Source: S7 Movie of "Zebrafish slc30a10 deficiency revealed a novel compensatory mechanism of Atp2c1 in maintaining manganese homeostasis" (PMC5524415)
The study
The authors use CRISPR/Cas9 to make zebrafish mutant for slc30a10, the counterpart of a human manganese transporter gene linked to an inherited movement and liver disorder. They expose wild-type and mutant animals to manganese and examine behaviour and tissues.

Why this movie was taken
It is the wild-type group of the manganese exposure test. Wild-type embryos were placed in 250 µM manganese (MnCl2) for 24 h starting at 5 days post-fertilisation (dpf) and filmed at 6 dpf. It is a single view of several animals in a round well, without fluorescent markers; the paper describes recording in 6-well plates with a stereo microscope. In the escape test a soft tip is used to touch the tail; a thin probe enters the field in this movie. The frames are 640 by 512 pixels and many are duplicates; no clock or scale bar is printed, and the frame interval is not stated.

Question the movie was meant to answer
How do wild-type animals move, and how do they respond to touch, after this manganese exposure?

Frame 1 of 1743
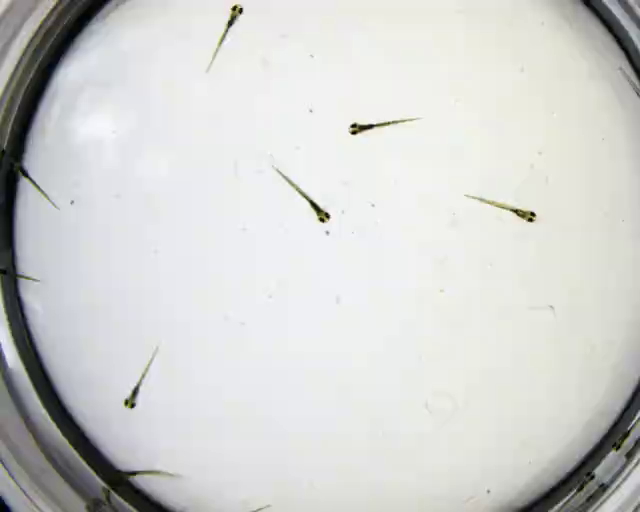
These 6 dpf wild-type larvae carry a complete swimming circuit that the test will challenge after 24 h in manganese. In zebrafish of this age, hindbrain and midbrain neurons start short swim bouts, spinal networks alternate contraction of left and right trunk muscle, and the inner ear and swim bladder help keep the fish upright. Touch on the tail excites sensory neurons in the skin; their signal reaches spinal and hindbrain escape circuits, including the Mauthner cells, which can trigger a fast body bend and a burst of swimming within milliseconds. Slc30a10 is known to export manganese from cells, so these animals should be able to limit its build-up; excess metal could disturb neurons, muscle or balance.

Five larvae lie in open water and others sit against the wall, with no shared heading. In the larvae seen clearly, both pigmented eyes show from above on either side of the head and the trunk is straight, so they are probably holding a normal dorsal-up posture with even muscle tone. No larva in open water is caught in a strong bend, which fits the pause between bouts, but one frame cannot separate resting from reduced movement. The probe is not in view, so touch responsiveness is still untested.

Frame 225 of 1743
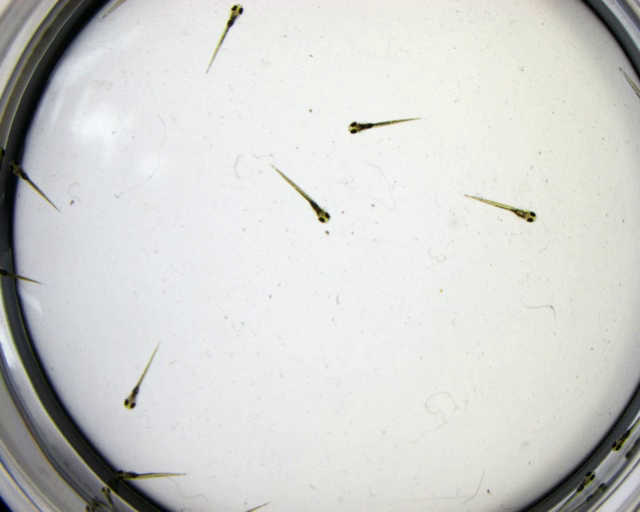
The larvae stay at rest. All five in open water keep the same place and heading throughout, so none shows a net displacement from a swim bout, although a brief twitch between the sampled moments could be missed. Unexposed larvae of this age often swim in frequent short bouts but can also pause for long periods. This stillness could therefore be ordinary rest or manganese-lowered drive from the brain, and with an unknown frame interval and no unexposed group here the movie cannot yet choose between them.

Balance appears intact: the open-water larvae still show both eyes from above, with straight trunks and no roll or drift. This makes gross failure of the inner ear–hindbrain posture reflex less likely, though larvae resting on the well floor would need less active correction. One larva at the wall seems to straighten its tail early on, but the blurred first frame makes that doubtful. No probe has arrived, so the escape circuit remains untested.

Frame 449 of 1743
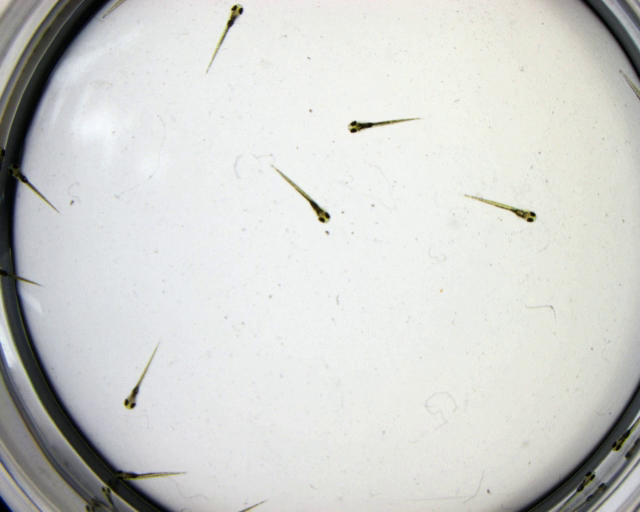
The larvae's swim circuits remain quiet. All five open-water animals hold the same place, heading and straight trunk, and the larvae visible at the wall show no clear movement either, so I see no sign that a swim bout has moved any of them. The stillness now spans about a quarter of the movie's frames, but many are duplicates, so the real time may be short and a bout rate cannot be estimated.

The longer quiet adds one point: there is no sustained circling, repeated body bending or rolling, as might be expected if manganese had made motor circuits overactive or badly disturbed balance. It does not separate calm rest from lowered swim drive, because both leave trunk muscle silent. A larva with a working escape pathway can rest like this and still respond to touch; the probe has not yet appeared, so that remains untested.

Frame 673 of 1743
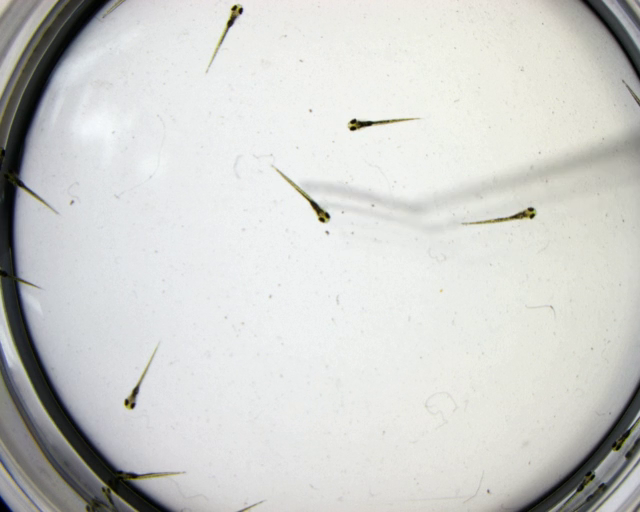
One larva uses its trunk motor circuit for the first time in the sampled frames, in two small bouts. The open-water animal at the right first curves its tail to its left, which turns its body by less than 10°. After a pause it bends that way again, and its head swings until it has turned about 30° to its left in all. It then straightens with both eyes still visible from above. Muscle on the bent side probably shortened more strongly while the opposite side was held quiet. Its head barely advances, so these are small turns rather than a burst of escape swimming, and they show that directed bending and recovery of posture survive the manganese exposure in this animal.

The first bout comes just after the defocused probe has passed over this larva, and the second begins as the probe comes back into view, but no contact is visible. Water motion sensed by lateral-line hair cells, sight of the probe, or spontaneous turning could each explain them. The other open-water larvae hold still, including the central one, even as the defocused probe reaches beside its trunk; without clear contact, this is not yet a failed touch response.

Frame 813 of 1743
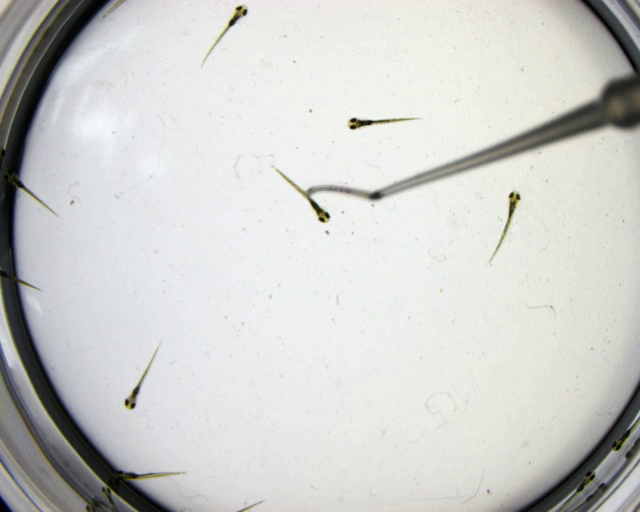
Turning circuits are now active in two larvae, while the touch target stays still. The larva beneath the probe's shaft pivots about 60–65° to its left in two steps, each with a tail bend to that side, a pause between them and little forward travel. This stop-and-go pattern suggests routine turns, in which hindbrain reticulospinal neurons bias trunk contraction to one side, rather than a Mauthner-type escape. Zebrafish are known to chain same-direction turns spontaneously (PMC4841782), but the moving shaft could also have prompted these through vision or the lateral line. The larva at the upper edge turns about 10° the other way, far from the tip, and it starts in the same sampled frame as the second of these steps. A vibration or shadow reaching both animals could have set off the pair, though one coincidence cannot show that.

The central larva keeps its straight trunk as the probe tip comes into focus and appears to meet its mid-trunk. Its body is not pushed aside, so a firm touch is not proven; the contact could have been too gentle to bring skin sensory neurons to threshold, or the escape pathway may be less responsive. The first reading is favoured by the study's unexposed wild-type movie, where a larva also lies still with the tip over its tail before it leaves. No escape has yet been seen.

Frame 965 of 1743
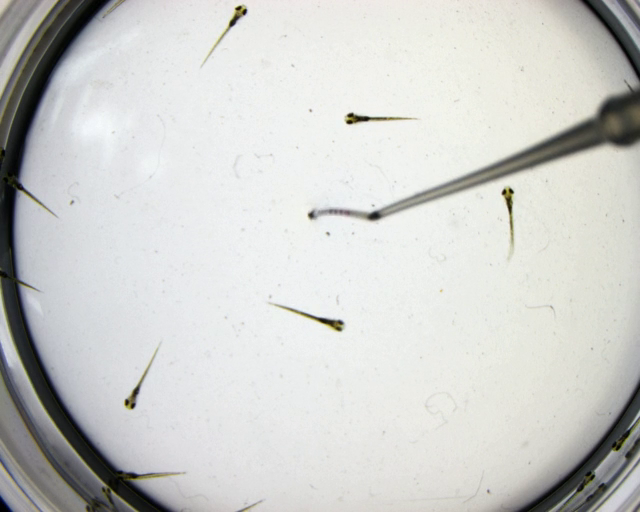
The central larva now escapes, so in this animal the path from sensory input to trunk muscle still works after manganese. After lying quiet with the tip against its mid-trunk, it leaves so fast that a single frame holds faint traces of its old position, a strongly curved body and its straightened body, with the head nearly one and a half body lengths away. The probe barely moves beforehand, so muscle rather than a push carried it. The first faint blur and then the curved trace both lie on the side away from the tip. The animal nevertheless ends only about 25° left of its old heading, consistent with an initial turn away from touch and then a counter-turn. Trigeminal or Rohon-Beard touch neurons probably drove Mauthner or related reticulospinal cells, although the delay after apparent contact leaves a small extra press or spontaneous departure possible. The earlier lack of response was therefore probably weak stimulation rather than a lost escape pathway.

The larva stops upright with a straight trunk, so posture recovers. The right-hand larva makes a separate left turn of about 20° before this escape; later its tail tip blurs, probably from small beats.

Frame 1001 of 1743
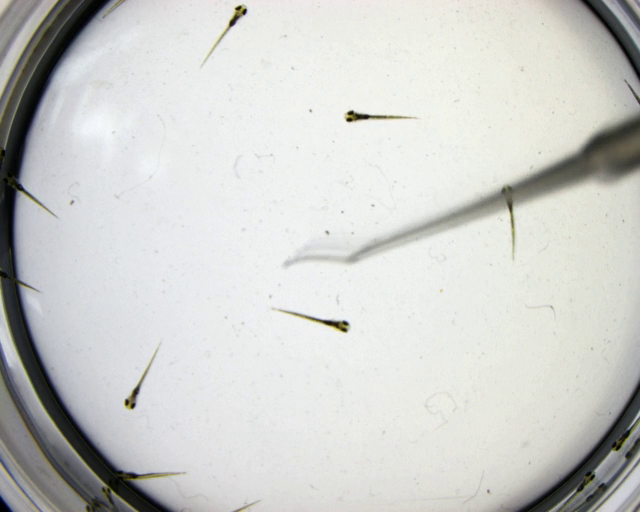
The sensory-motor system is between touches: no larva makes an escape or a large turn as the probe is lowered across the well. The right-hand larva instead makes small beats of the tail tip, which blurs, sharpens and blurs again while its head stays in place. Spinal networks are probably driving weak alternating contraction in the hindmost trunk muscle, too little for thrust but perhaps useful for trimming posture. The beats were already under way before the shaft covered its head, so the shaft need not have caused them. The head still shows through the defocused shaft, which therefore probably passes above without contact; the passing shadow does not trigger an escape in this animal.

The central larva, now resting below the probe after its escape, slips forward by less than a tenth of a body length and swings about 4° to its left, with no visible bend. The slow end of its glide, fin strokes, weak tail beats or displaced water could explain this. The tip now approaches its tail but remains about half a body length away, so this is not yet a second touch test.

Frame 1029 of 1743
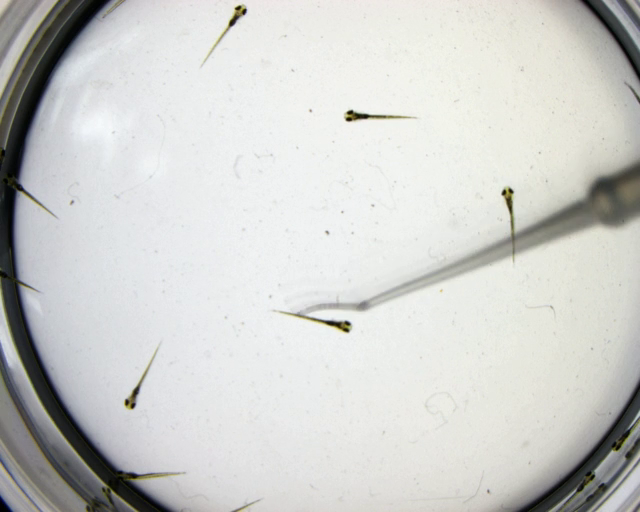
The central larva, which escaped earlier and now lies below the probe, has not yet fired a second escape, although the tip has now come down to its tail. The tip descends in steps through the interval and by the last frame appears to overlap the rear part of the tail. The larva keeps its place, its heading and an almost straight trunk. Contact is not certain from above, because the tip could lie over the tail without pressing on it. If it does touch, Rohon-Beard or dorsal root ganglion endings in the tail skin would be the likely sensors. The light, slow approach may still be below their threshold, so this is the start of a second test rather than a failed response.

The right-hand larva's tail-tip beats have faded, and its tail is now sharp and straight. The shaft moves from over its head to over its tail without provoking a turn, so shadow and slow water movement again seem too weak to start an escape. Near the right wall, a partly visible larva's tail curves slightly in the last frame, probably a small local bend.

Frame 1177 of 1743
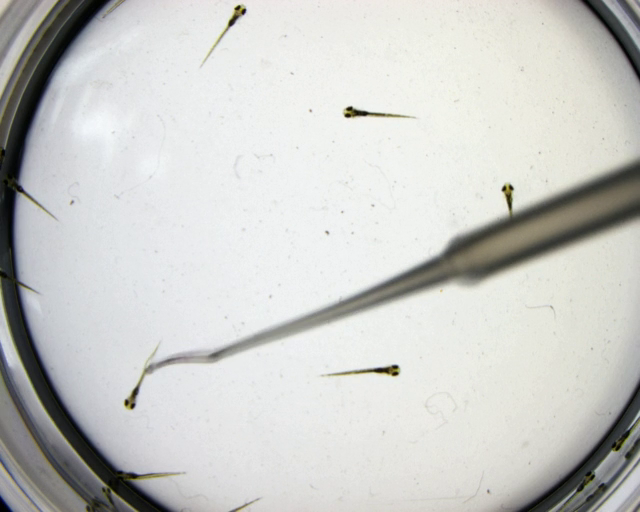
The central larva now escapes a second time, so touch on the body can still drive its trunk muscle after manganese. It stays straight while the tip slides from its tail to about mid-trunk. A faint, strongly C-shaped trace then appears on the side away from the tip, as expected for a fast turn away from touch, and the larva comes to rest nearly a body length away, forward and on that same side, after its tail has blurred with beating. Rohon-Beard or dorsal root ganglion neurons probably excited reticulospinal escape cells, with alternating trunk contraction adding the thrust. Its heading ends only about 20° left of the original, which fits a turn away followed by a counter-turn. It stops upright and straight.

The other open-water larvae do not escape with it, so the response is local to the touched animal. The larva at the right wall slides slowly out of view with its tail curved, so its earlier bend probably began a slow swim or turn. The tip now overlaps the lower-left larva's tail; that animal has not yet responded, and firm contact is unproven.

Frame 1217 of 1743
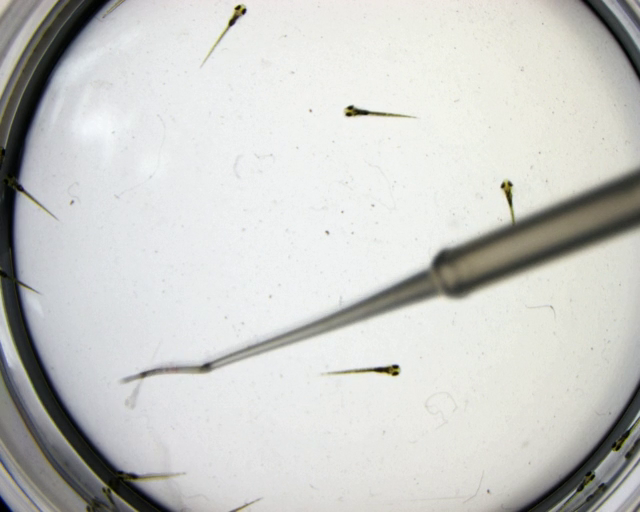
The lower-left larva now escapes, the second animal to do so under the tip, which strengthens the case that touch can still drive fast swimming after this manganese exposure. It stays straight while the tip edges along its body, then leaves its place within a few frames, faster than the frames can record. Only a faint remnant of its old outline persists, from frame blending, along with a faint smear ahead and to its left that reaches the well edge. The smear is turned about 45° left of the old heading, toward the side from which the probe came. It has probably swum there, but I cannot identify it at rest, so neither its first bend nor its recovery of posture can be judged. A first turn away followed by a larger counter-turn could still have occurred between frames.

Touch neurons in the tail or trunk skin probably recruited reticulospinal and spinal swim circuits. The delay again suggests that light contact had to build up to threshold.

The other open-water larvae do not escape. The right-hand one only shifts forward slightly with a turn of a few degrees, probably a weak postural movement.

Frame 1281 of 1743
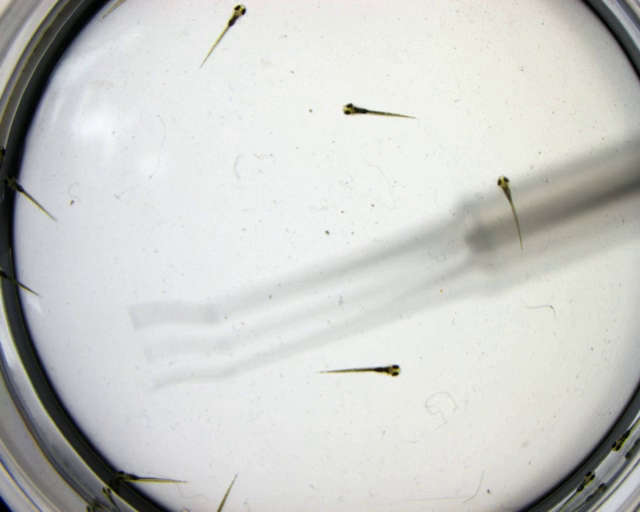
The touched larva's escape is over and no further escape is triggered, so the fast response stays with that animal. Its remnant fades and it does not reappear in open water. The smear it left leads to the lower well edge, so it has probably swum out of view there, and its recovery of posture stays unjudged.

Two resting neighbours on its path now shift. A wall larva whose tail the swimmer's smear crossed swings that tail by a few degrees, then holds still. Another at the lower edge, with only its tail in view, swings the tail by roughly 30–40° as if pivoting about its hidden head, blurs, then holds still. Both start just after the escape, so the passing swimmer may have nudged them or stirred lateral-line hair cells, although spontaneous movement is possible.

The right-hand larva drifts round to its left by several degrees with a slight tail curve. This slow change suggests fin strokes or weak trunk contraction, not Mauthner-driven bending. Lifting the probe sweeps a shadow and water past this animal and the central one, yet neither escapes, which again suggests that these larvae do not startle at every disturbance.

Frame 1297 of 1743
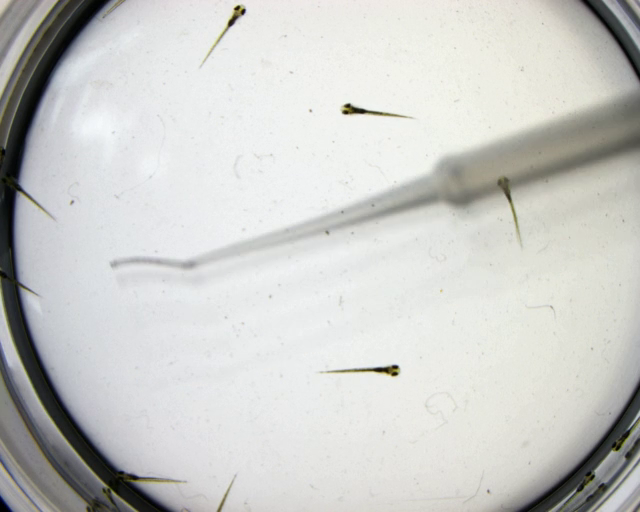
The larvae are resting between touches, and none turns, swims or escapes as the probe is lowered again. The open-water animals keep their places, headings and straight or only faintly curved trunks. The larva at the lower edge, which swung its tail earlier, also stays still, so its movement was a brief bout and did not become continued swimming.

The right-hand larva's head is again covered by the moving shaft, yet its escape circuit is not triggered. Its tail tip softens slightly at the end, perhaps from weak beats of the hindmost trunk muscle like those before, but the change is too small to be sure. The repeated lack of startle fits a shadow and water disturbance that stay below escape threshold, though some habituation to repeated passes is possible.

The tip comes into focus about a body length from the tails of the larvae at the left wall, so their touch response remains untested.

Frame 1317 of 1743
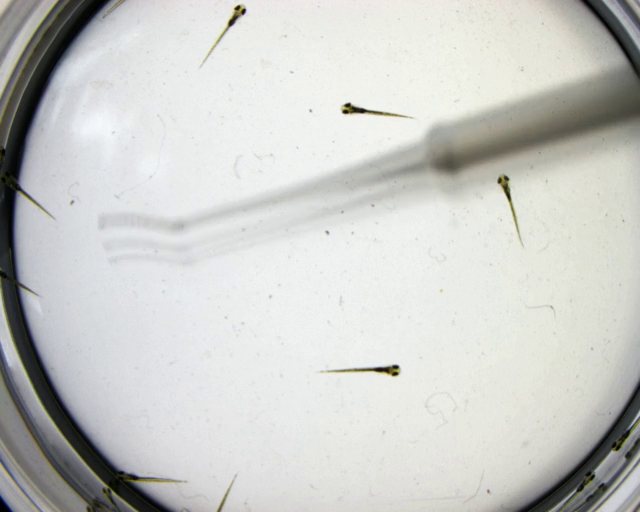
The larvae stay at rest, and the left-wall animals remain untested: the tip hovers, then lifts out of focus about a body length from their tails without touching either. Both keep their place and heading, so this gives no evidence about their touch pathway. The open-water larvae and the one at the lower edge also hold still.

The right-hand larva keeps its place and heading as the shaft withdraws from over its head. Both eyes then show clearly from above, so dorsal-up posture was kept and neither the shadow nor its removal triggered an escape. A visual or lateral-line signal may reach its brain and still fall short of the escape threshold. Its slightly curved tail looks straighter once uncovered, perhaps as weak tail muscle activity ends. However, the overlying shaft blurs this animal, so the tail-tip softening noted earlier is doubtful as evidence of beating.

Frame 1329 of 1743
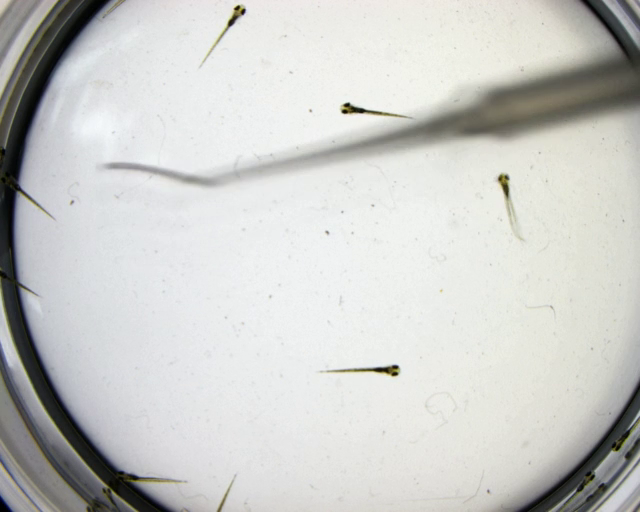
The right-hand larva switches on its swim muscle again, this time along most of the tail. Its tail tip softens first, then the tail splits into two or more faint traces from just behind the yolk and gut region to the tip, while its head shifts hardly at all. Spinal networks are probably driving alternating left-right contraction that reaches further forward than the earlier tail-tip beats. The doubled outline could be separate tail positions merged by exposure or frame blending, so beat rate and the side of the first bend cannot be read.

The shaft no longer covers this animal, so the beating is clearer than in the earlier doubtful case. With no strong body bend or dash, it looks like weak swimming or the start of a bout, not an escape. The withdrawing shaft may have prompted it through vision or the lateral line, but it could be spontaneous. The other open-water larvae stay still, and the left-wall larvae remain untouched.

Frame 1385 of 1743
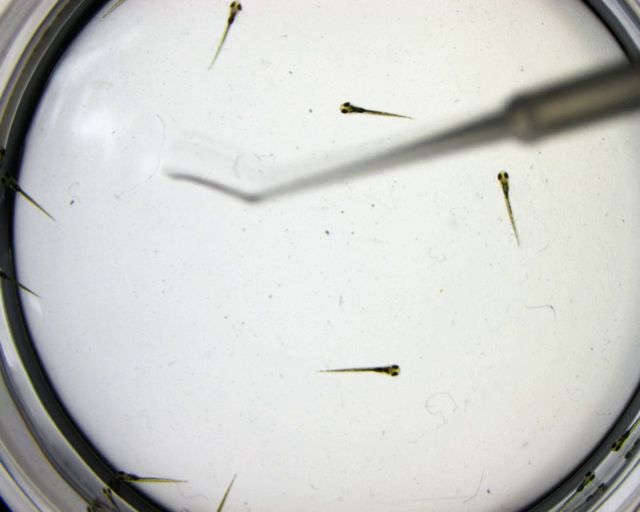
The right-hand larva's tail beating dies away instead of growing into a swim bout. Its doubled tail merges into one curved outline, then straightens, while the head stays in place and both eyes remain visible from above. Spinal networks were therefore probably driving a weak, brief rhythm that produced little net thrust. This makes my earlier "start of a bout" reading less likely.

As that animal settles, the upper-edge larva activates its own turning circuit. Its tail splits into two traces, then sharpens as the body comes to rest about 12° to its left, having advanced less than a tenth of a body length. Hindbrain reticulospinal neurons probably gave trunk contraction a slight left bias for a routine turn, since a Mauthner-type escape would bend and displace it far more. The tip comes no closer than about a body length, so touch is excluded; vision, water motion or spontaneous drive remains possible. The other open-water larvae stay still, and the left-wall animals remain untested.

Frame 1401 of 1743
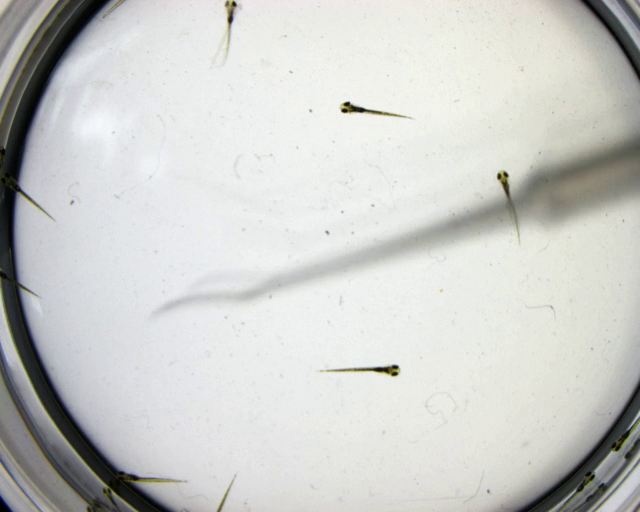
The upper-edge larva makes a second routine turn to its left, again with no touch. Its body pivots roughly 15–20° and its head slips slightly toward the well edge, while the tail shows as two faint traces that persist to the last frame. One trace may be its old position left by frame blending, so I cannot tell whether it is still beating. Repeating the direction of its last turn fits a hindbrain turning bias that outlasts a single bout, as known in larvae of this age. The pivot is much smaller than an escape, and the tip is far away.

The right-hand larva starts first: its tail splits into two traces as the shaft swings close to its head, then narrows to one gently curved outline with the head in place. This is another weak beating episode. Its recurrence near the moving shaft makes a visual or lateral-line prompt somewhat more plausible, but this animal has also beaten before the shaft covered it. The other open-water larvae stay still, and the left-wall animals remain untouched.

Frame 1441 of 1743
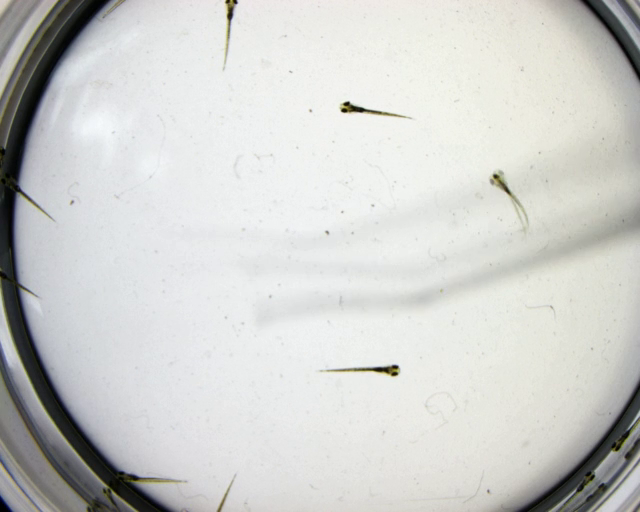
The right-hand larva engages its turning circuit in steps and ends the interval mid-turn. Its tail first doubles as the shaft sweeps over it and past its head. The body then rests straight, roughly 10° further left, and as the shaft withdraws a second bout doubles both head and tail, with the tail curved to the left. Hindbrain reticulospinal neurons are probably biasing trunk contraction to that side. The head mostly swings rather than advances, so this looks like a routine turn, not an escape. Unlike its weak beating episodes, this activity changes heading. Its timing fits a visual or lateral-line prompt, and the shaft overlaps the tail without visible contact, but spontaneous drive remains possible.

The upper-edge larva settles with one straight tail, so its second trace was probably its old position and its turn is complete. The other open-water larvae stay still. The tip comes within about a body length of the left-wall larvae but out of focus, leaving their touch response untested.

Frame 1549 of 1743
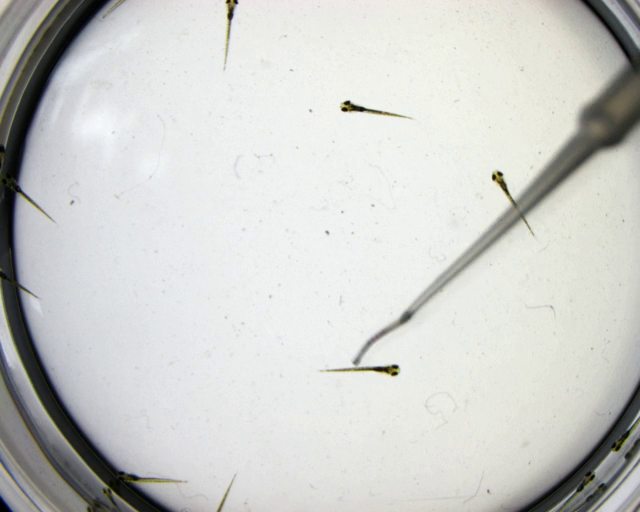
The central larva, which has already escaped twice, is being tested again but has not yet fired an escape. The tip descends near the end of its tail, appears to cross the rear tail, lifts slightly away, then returns close beside its trunk. The larva keeps its place, heading and straight body throughout. Its skin touch neurons may have received little or no pressure, since the body is never pushed and a narrow gap seems to remain at the end. Earlier escapes also followed a delay near the tip, so this is not yet a failed response; habituation after the two escapes is another possibility, since touch-evoked escapes are known to habituate in larval zebrafish (PMC6449028).

The right-hand larva ends its turn: its doubled outline becomes one slightly curved tail, then straightens, with both eyes visible from above. It then stays quiet while the shaft slides across its tail, which weakens the idea that shaft movement alone drives its bouts. The other open-water larvae rest, and the left-wall animals remain untested.

